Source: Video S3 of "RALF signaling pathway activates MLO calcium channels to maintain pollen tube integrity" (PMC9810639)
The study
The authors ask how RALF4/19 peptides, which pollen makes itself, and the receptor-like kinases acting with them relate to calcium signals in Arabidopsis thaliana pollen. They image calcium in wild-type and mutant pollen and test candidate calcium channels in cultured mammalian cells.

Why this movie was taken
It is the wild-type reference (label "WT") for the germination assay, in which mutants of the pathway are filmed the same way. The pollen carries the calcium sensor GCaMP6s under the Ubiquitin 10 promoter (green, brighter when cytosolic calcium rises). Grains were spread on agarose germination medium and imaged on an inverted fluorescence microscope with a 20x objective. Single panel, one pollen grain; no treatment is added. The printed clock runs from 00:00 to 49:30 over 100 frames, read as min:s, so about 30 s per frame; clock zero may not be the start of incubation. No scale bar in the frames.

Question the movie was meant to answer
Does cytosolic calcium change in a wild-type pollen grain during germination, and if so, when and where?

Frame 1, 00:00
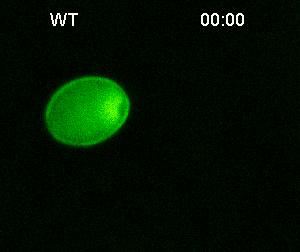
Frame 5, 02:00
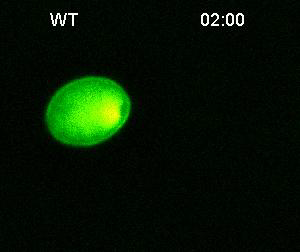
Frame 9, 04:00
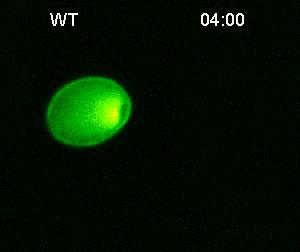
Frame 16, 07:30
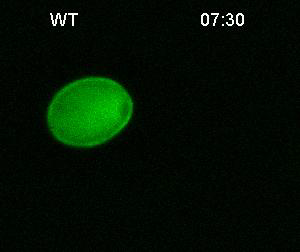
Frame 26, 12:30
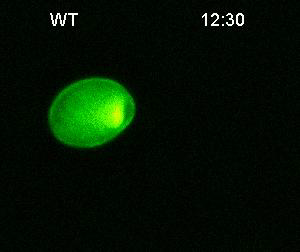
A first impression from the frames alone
The calcium patch shifts sideways along the pole before settling. During the first episode the brightest GCaMP6s point does not stay fixed. It lies toward one flank at 01:00 and 02:30, is more central at 05:30, and lies toward the opposite flank at 07:00. The weak signal is nearer the first flank at 09:30 and the other at 11:00. From 12:30 the hotspot stays near the first flank and centre, close to where the tube later exits. The notes treat the pole as one repeating site. Wandering then settling would resemble polarity patches that explore a region before locking, as described for small-GTPase domains in other polarised cells. Moving clusters of open channels, or vesicles briefly excluding sensor, are also possible. This is inference from small shifts, and the dim phases are noisy.

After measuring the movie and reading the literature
Pollen calcium hotspot shifts sideways before tube emergence
In the one wild-type pollen grain filmed, the centre of the calcium hotspot under the future exit point shifted back and forth by about two micrometres for twelve minutes and then varied less until the tube broke out; whether one patch moved or several fixed zones took turns is not settled.

Before an Arabidopsis pollen grain puts out a tube, calcium rises in a patch under the future exit point. The paper scores its height. The first reader thought the patch wandered sideways, then settled. In the one wild-type grain filmed, the wander is real; settling is weak, and the cause is untested.

Each frame was registered on the outline away from the pole; the grain drifts smoothly and hardly rotates through frame 37. The patch centre lies near the exit line from 01:00 to 04:00, is 6.5 px toward the upper flank at 07:00, nearly disappears, returns 1.9 px on the lower side at 09:30, is at -4.0 px at 10:30, and from 12:30 stays within about 2 px. Noise is 0.2-0.8 px. By the ruler of Fig. 1c the range is about 2 µm.

The rim beside the patch stays within 1 px, position does not follow brightness, and artificial patches are recovered within 0.7 px. Dividing by quiet frames enlarges the movement and deeper cytoplasm follows it, which argues against displaced sensor, though no calcium-insensitive reference exists. Focus changes are small, but the sharpness difference between the two rims does covary with position (r=-0.51), so a minor tilt is not excluded.

Three results cut against the full story. The spread halves after 12:30, but a shift test gives p=0.10. The wall advances gradually from the start, so bulging does not mark a clear moment of settling. And between 04:00 and 07:00 the patch first widens on one side, then retracts on the other; two fixed zones trading weight fit as well as or better than one sliding profile, though that comparison favours two zones. The safe claim is a shift of the calcium pattern, not a travelling patch.

No other movie repeats the test. The ralf4 ralf19 grain has no patch by the same contrast measure; the MARIS R240C patch stays put but belongs to a mutant that does not germinate in the film.

The source paper does not report it in the text passages read, Figs 1-5 or Figs S1-S4. The nearest work found that ROPGEF8, 9 and 11 domains drift laterally near the germination site in about half of Arabidopsis grains and that gef8 changes calcium elevations; in the parts read, sideways calcium movement was not described. What is left as new is a calcium-level case, in one grain. Imaging calcium with a GEF marker in many grains would decide whether calcium follows the domain.

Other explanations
1) Several fixed calcium-entry zones changing weight: not excluded, about 0.4. Residuals for frames 10-14: two fixed 0.022-0.030, single shift 0.025-0.042. The comparison favours two zones unfairly: it has an extra parameter and takes frame 15 as one template. Factorisation was inconclusive. The return on the other side after the dark gap also fits.
2) Grain drift or rotation: excluded for frames 1-37, <0.02.
3) Noise or display saturation: excluded for the main excursions, <0.03.
4) Vesicles or cap displacing sensor: F/F0 and the deep band argue against; no calcium-insensitive reference, F0 rests on two frames, and cap-minimum position correlates with b at r=-0.50 though that measure often hit its window edge. Sole cause 0.07.
5) Focus or tilt: each rim's sharpness correlates only weakly with b (early 0.30 and -0.25) and varies less than a 1-px blur would cause, by metric control; but the upper-minus-lower difference gives r=-0.51 early. That may be tilt or patch glow on the rim; frames 20 and 23, on opposite sides, have the same difference (0.012). 0.07.

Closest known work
Nearest: PMC12043234 (opened; PLoS Biol 2025). SAME: Arabidopsis pollen in vitro, before emergence, a polar domain that drifts laterally near the germination site (GEF8/9/11, about 50% of grains). DIFFERENT: the marker is a ROPGEF; Ca2+ (RGeco1) was counted as long elevations with kymographs through the site, and no lateral Ca2+ shift is described in the parts read. LEFT AS NEW: the calcium pattern itself shifts sideways, in one grain.
PMC11136663 (opened, passages): GCaMP6m in WT pollen, large oscillations 'gradually propagated towards the germination aperture'; sideways shift not described there.
PMC6070293 (opened, passages): exploratory then stable Cdc42/Ras1 patch in mating fission yeast; behaviour class only.
PMC4404733 (opened, passages): vesicle and actin polarisation before germination.
Iwano 2004 (cited) not opened.

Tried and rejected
Cap-minimum tracking (hits window edge). Factorisation to separate moving from fixed sources (inconclusive). Rotation fit in frames about 39-57 (jumps). F/F0 centroid in frames 16-18 (no patch). Brightest pixel (SD 0.8-3.7 px). R240C positions before frame 25 (flooded cell). First focus script stopped with an error after its focus output; the rest was rerun in a check. Link between settling and wall bulging weakened: rim advance rises gradually from the start, 0.5 px by 05:00, 1.1 at 11:00, 1.4 at 12:00, then flat to 18:00. Six searches showed no report of sideways calcium movement.

